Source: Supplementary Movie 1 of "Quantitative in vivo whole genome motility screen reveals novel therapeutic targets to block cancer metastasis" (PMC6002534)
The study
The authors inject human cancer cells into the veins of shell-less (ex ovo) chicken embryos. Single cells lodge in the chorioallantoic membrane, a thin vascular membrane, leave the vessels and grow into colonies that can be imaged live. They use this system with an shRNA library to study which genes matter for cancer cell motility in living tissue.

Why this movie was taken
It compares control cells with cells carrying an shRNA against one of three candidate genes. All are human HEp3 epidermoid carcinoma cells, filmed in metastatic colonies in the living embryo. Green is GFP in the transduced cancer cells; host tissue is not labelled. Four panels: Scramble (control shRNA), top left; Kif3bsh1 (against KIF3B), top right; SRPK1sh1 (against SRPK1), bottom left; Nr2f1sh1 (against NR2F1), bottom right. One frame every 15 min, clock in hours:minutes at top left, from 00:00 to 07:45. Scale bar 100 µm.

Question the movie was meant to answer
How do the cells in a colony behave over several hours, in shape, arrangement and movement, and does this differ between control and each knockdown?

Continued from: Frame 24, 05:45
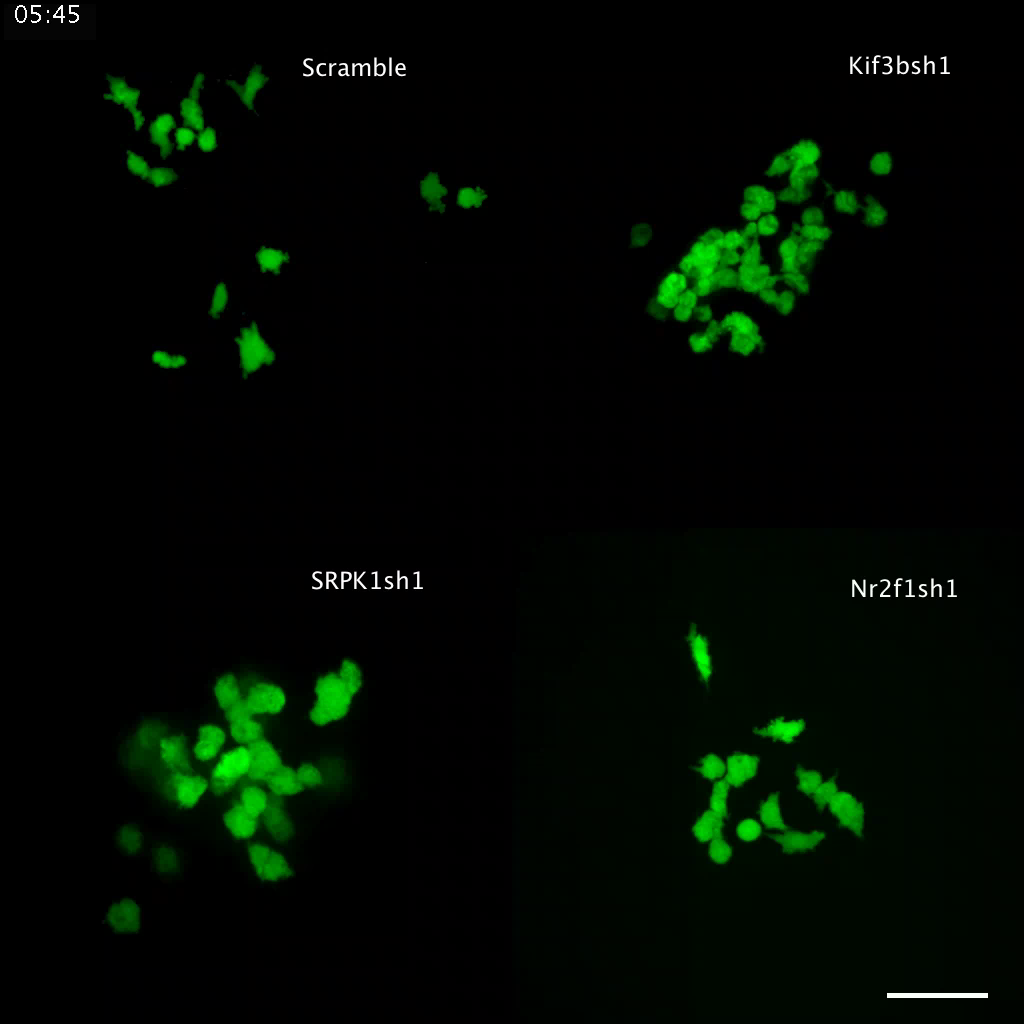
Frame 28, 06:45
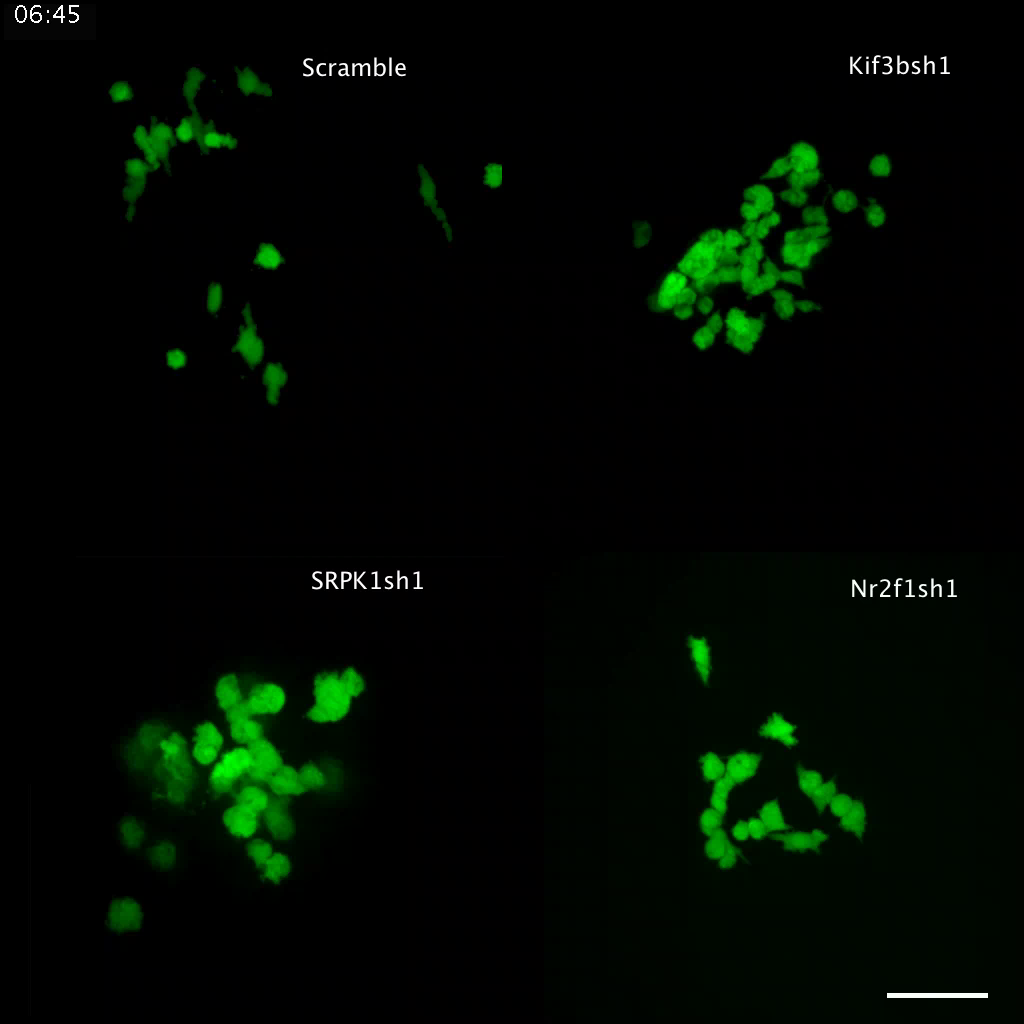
Control cells resolve their contacts by separating. The large bipolar cell and its bright neighbour come apart between 06:00 and 06:45, confirming overlap rather than fusion; the neighbour pulls clear, leaving their centres about 45 µm apart. In the other pair, the brighter cell forks a process away from its partner and travels about 30 µm, while the dimmer one stretches into an 80 µm spindle without much net travel. In the upper group, a branched outline parts into a rounded cell and an elongated one that crosses to the cells below, and another cell swings around its sister and grows a long tail. The recently mobile small cell rounds up, so polarity remains temporary.

The spherical NR2F1-knockdown cell becomes two equal smaller cells by 06:30, very probably by mitosis, and a second sphere in the left chain resolves into two by 06:45. The daughters stay adjacent, showing how poor dispersal could build a compact colony that is still proliferating. A KIF3B-knockdown sphere likewise becomes two by 06:15, and a small pointed cell appears just clear of that colony's lower margin. The SRPK1-knockdown pair stays joined, but a compact cell on the colony's left flank abruptly loses its outline between 06:15 and 06:30 and becomes a dim, fibrous patch with scattered specks. Cell death with fragmentation is the likeliest reading, though extreme flattening could look similar.

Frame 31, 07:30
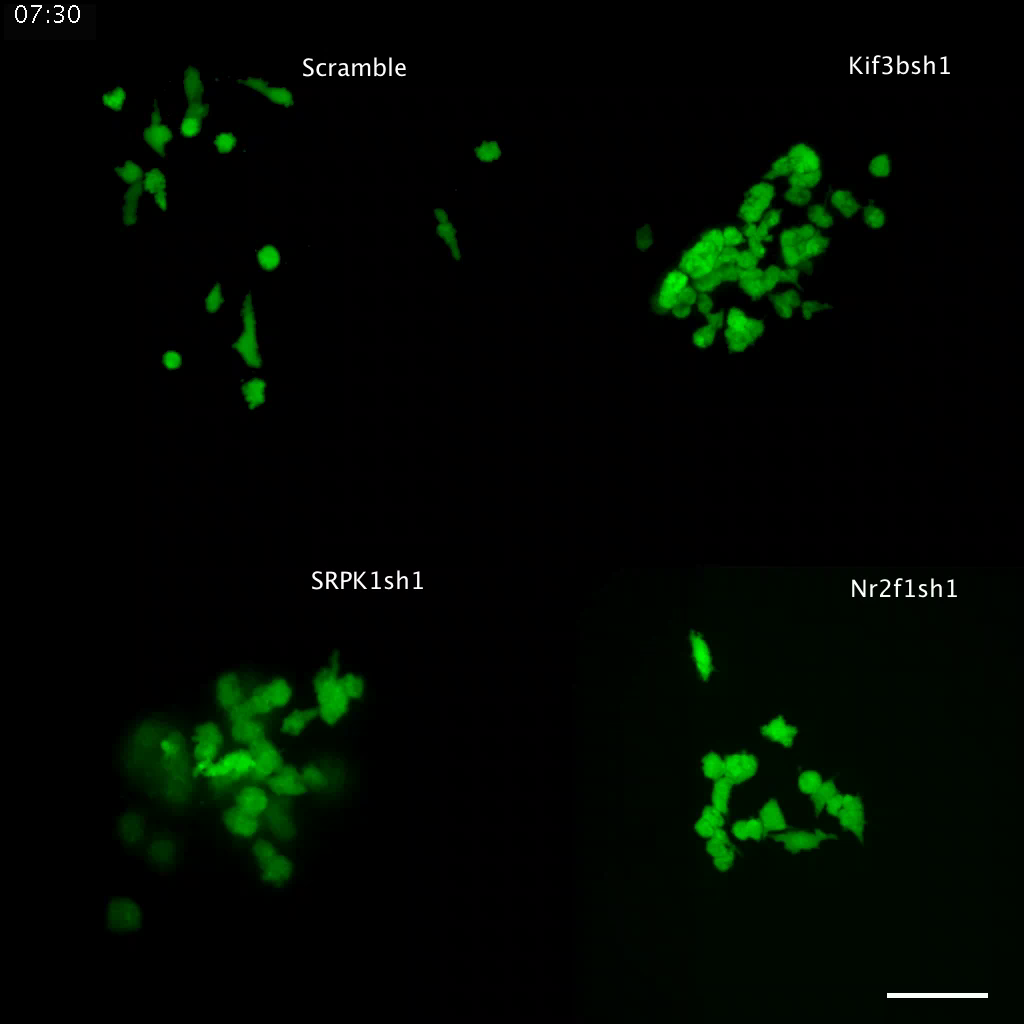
Control cells keep cycling between stretching, pulling up the rear and rounding, and their colony disperses further. The dimmer spindle, which had stretched without much travel, now moves: its trailing end comes in by about 45 µm while its opposite tip advances about 20 µm, so its centre shifts nearly 40 µm (0.8 µm/min). It shortens to roughly 50 µm as its former partner moves away. Myosin contraction with release of rear adhesions probably drives that shortening. In the upper group, the cluster splits: one cell moves down to join the lower cells while its neighbour becomes a separate spindle. The large bipolar cell grows and withdraws a side arm in place, and an isolated cell rounds into a smooth sphere, perhaps before mitosis or simply depolarised.

An SRPK1-knockdown cell emerges from a marginal group, elongates and nearly detaches, the clearest travel so far in that colony, and a bright central cell stretches a lobed process toward its neighbour. Motility is therefore reduced rather than abolished; softer focus makes finer changes here uncertain. KIF3B-knockdown cells mainly reshape, and the small pointed cell outside the margin does not move on. In the NR2F1 knockdown another sphere becomes two by 07:00, probably a further division; the earlier daughters remain adjacent and the colony keeps its layout.

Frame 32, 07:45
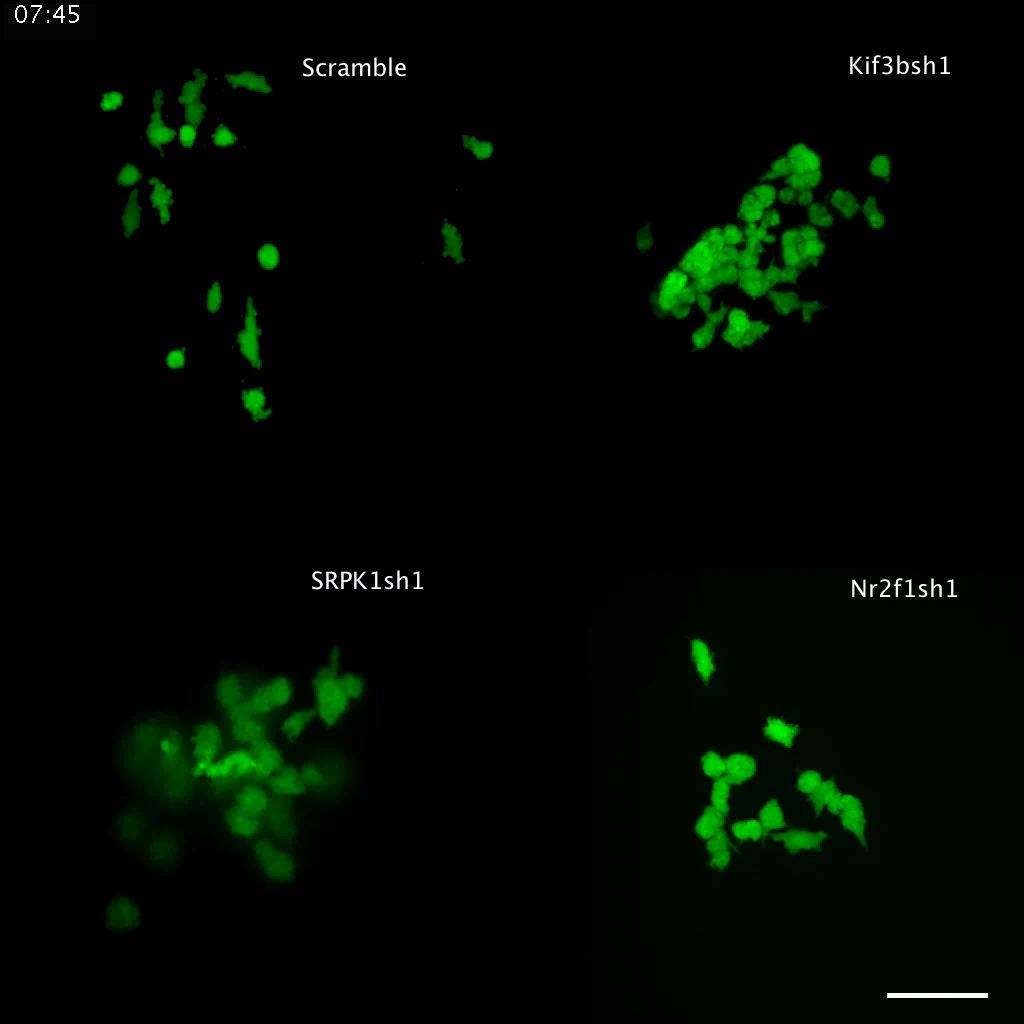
Control cells remain motile to the end, repeatedly polarising, letting go of neighbours and pulling in their rears. In the upper group a spindle travels about 20 µm in 15 minutes, its rear drawn in further than its tip advances, so contraction outpaces protrusion. A round sister comes free of the elongated cell it touched, and another pair separates too. The dimmer spindle shortens and broadens, while its former partner and the lowest cell push out blunt, lobed processes. These could be pressure-driven blebs or actin-rich protrusions; GFP cannot tell them apart. The smooth sphere has not divided, so mitosis remains unproven.

KIF3B-knockdown edge cells reshape within a colony that still holds together. NR2F1-knockdown cells mostly shorten in place, and the daughters of the recent divisions stay with their groups. The SRPK1-knockdown marginal cell gains little distance, though focus is soft.

Over nearly eight hours, the knockdown cells kept protruding, contracting and probably dividing, but rarely converted this into travel and separation; the KIF3B-knockdown cell that left its colony early has gone no further. This suggests a shared defect in coordinating protrusion, adhesion and rear release. Crowding is not enough to explain it, because the NR2F1-knockdown colony filled no more area at the start than the control one, but one colony each cannot exclude differences in local tissue.

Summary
HEp3 cells move through the membrane by polarising, extending a process, shifting the body into it and pulling in the rear, probably by actin-driven protrusion, adhesion and myosin contraction. GFP shows only the cell outlines. Control cells, already scattered at 00:00, repeat this cycle throughout, with bursts near 1 µm/min between stalls and rounding. An isolated pair converges by 04:00, touches at about 04:15, comes within a few micrometres again near 05:30 and separates by 06:45; the upper group splits further by 07:30. KIF3B-knockdown cells stay in one cohesive colony and extend and withdraw tails with little net travel; one exception leaves the edge from 01:45, moves about 30 µm, meets an isolated cell by 03:00 and then stalls, still tethered by a strand. SRPK1-knockdown cells stay clustered and mainly reshape; one cell probably fragments by 06:30 and one marginal cell nearly detaches by 07:30. NR2F1-knockdown cells, in chains and small groups, protrude more and shift 10–15 µm at times, but keep their layout. KIF3B- and NR2F1-knockdown spheres repeatedly become pairs, probably by division. The knockdowns thus appear to limit the conversion of protrusion into travel and separation, rather than shape change or proliferation.

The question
Behaviour differs clearly in these colonies. Control cells elongate, exchange neighbours, travel and disperse, whereas cells in all three knockdowns largely keep their positions and neighbours. One hour apart, control cell outlines overlap by only about 30%, against 70–77% in the knockdowns; three hours apart, about 20% against 58–68%. KIF3B- and SRPK1-knockdown colonies are compact with mostly rounded cells; the NR2F1-knockdown colony is looser, with more pointed cells, yet as stable as the others although it fills no more area than the control at 00:00. Comparing 00:00, 04:00 and 07:45 shows the contrast, and 02:30 shows that knockdown cells still protrude. Other movies of the study show the same compact KIF3B-knockdown colonies beside dispersed controls. The movie answers the descriptive question clearly but its cause only partly: it shows one colony and one shRNA per gene, KIF3B and SRPK1 colonies start denser, SRPK1 focus softens, and neither knockdown level nor host tissue is visible.

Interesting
First, an isolated KIF3B-knockdown cell grows a tail (02:30) and later shortens without net travel, so crowding alone is unlikely to hold it, while a neighbour leaves the colony but never frees its trailing strand. Lost coordination between front and rear is possible. I am fairly sure of the behaviour, not the cause. Imaging actin, adhesions, myosin and microtubules, with shRNA-resistant KIF3B rescue, would test it.

Second, a large control cell repeatedly changes its processes yet travels little from 02:30 to 07:45. Balanced competing fronts or anchorage to matrix could explain this. The behaviour is clear, but it is one cell. Rac/Rho biosensors with collagen and vessel imaging, then laser cutting of one process, could separate these.

Third, spheres become adjacent pairs in the KIF3B knockdown (01:15, 01:30, 02:15 and 06:15) and the NR2F1 knockdown (06:30, 06:45 and 07:00). Some roundness is therefore mitotic, and poor separation after division may help keep colonies compact. My confidence is high for the clearest divisions (01:15 and 06:30), lower for the crowded ones, and low for a knockdown effect on daughter separation. Histone and cadherin reporters could compare daughters across many control and knockdown divisions.

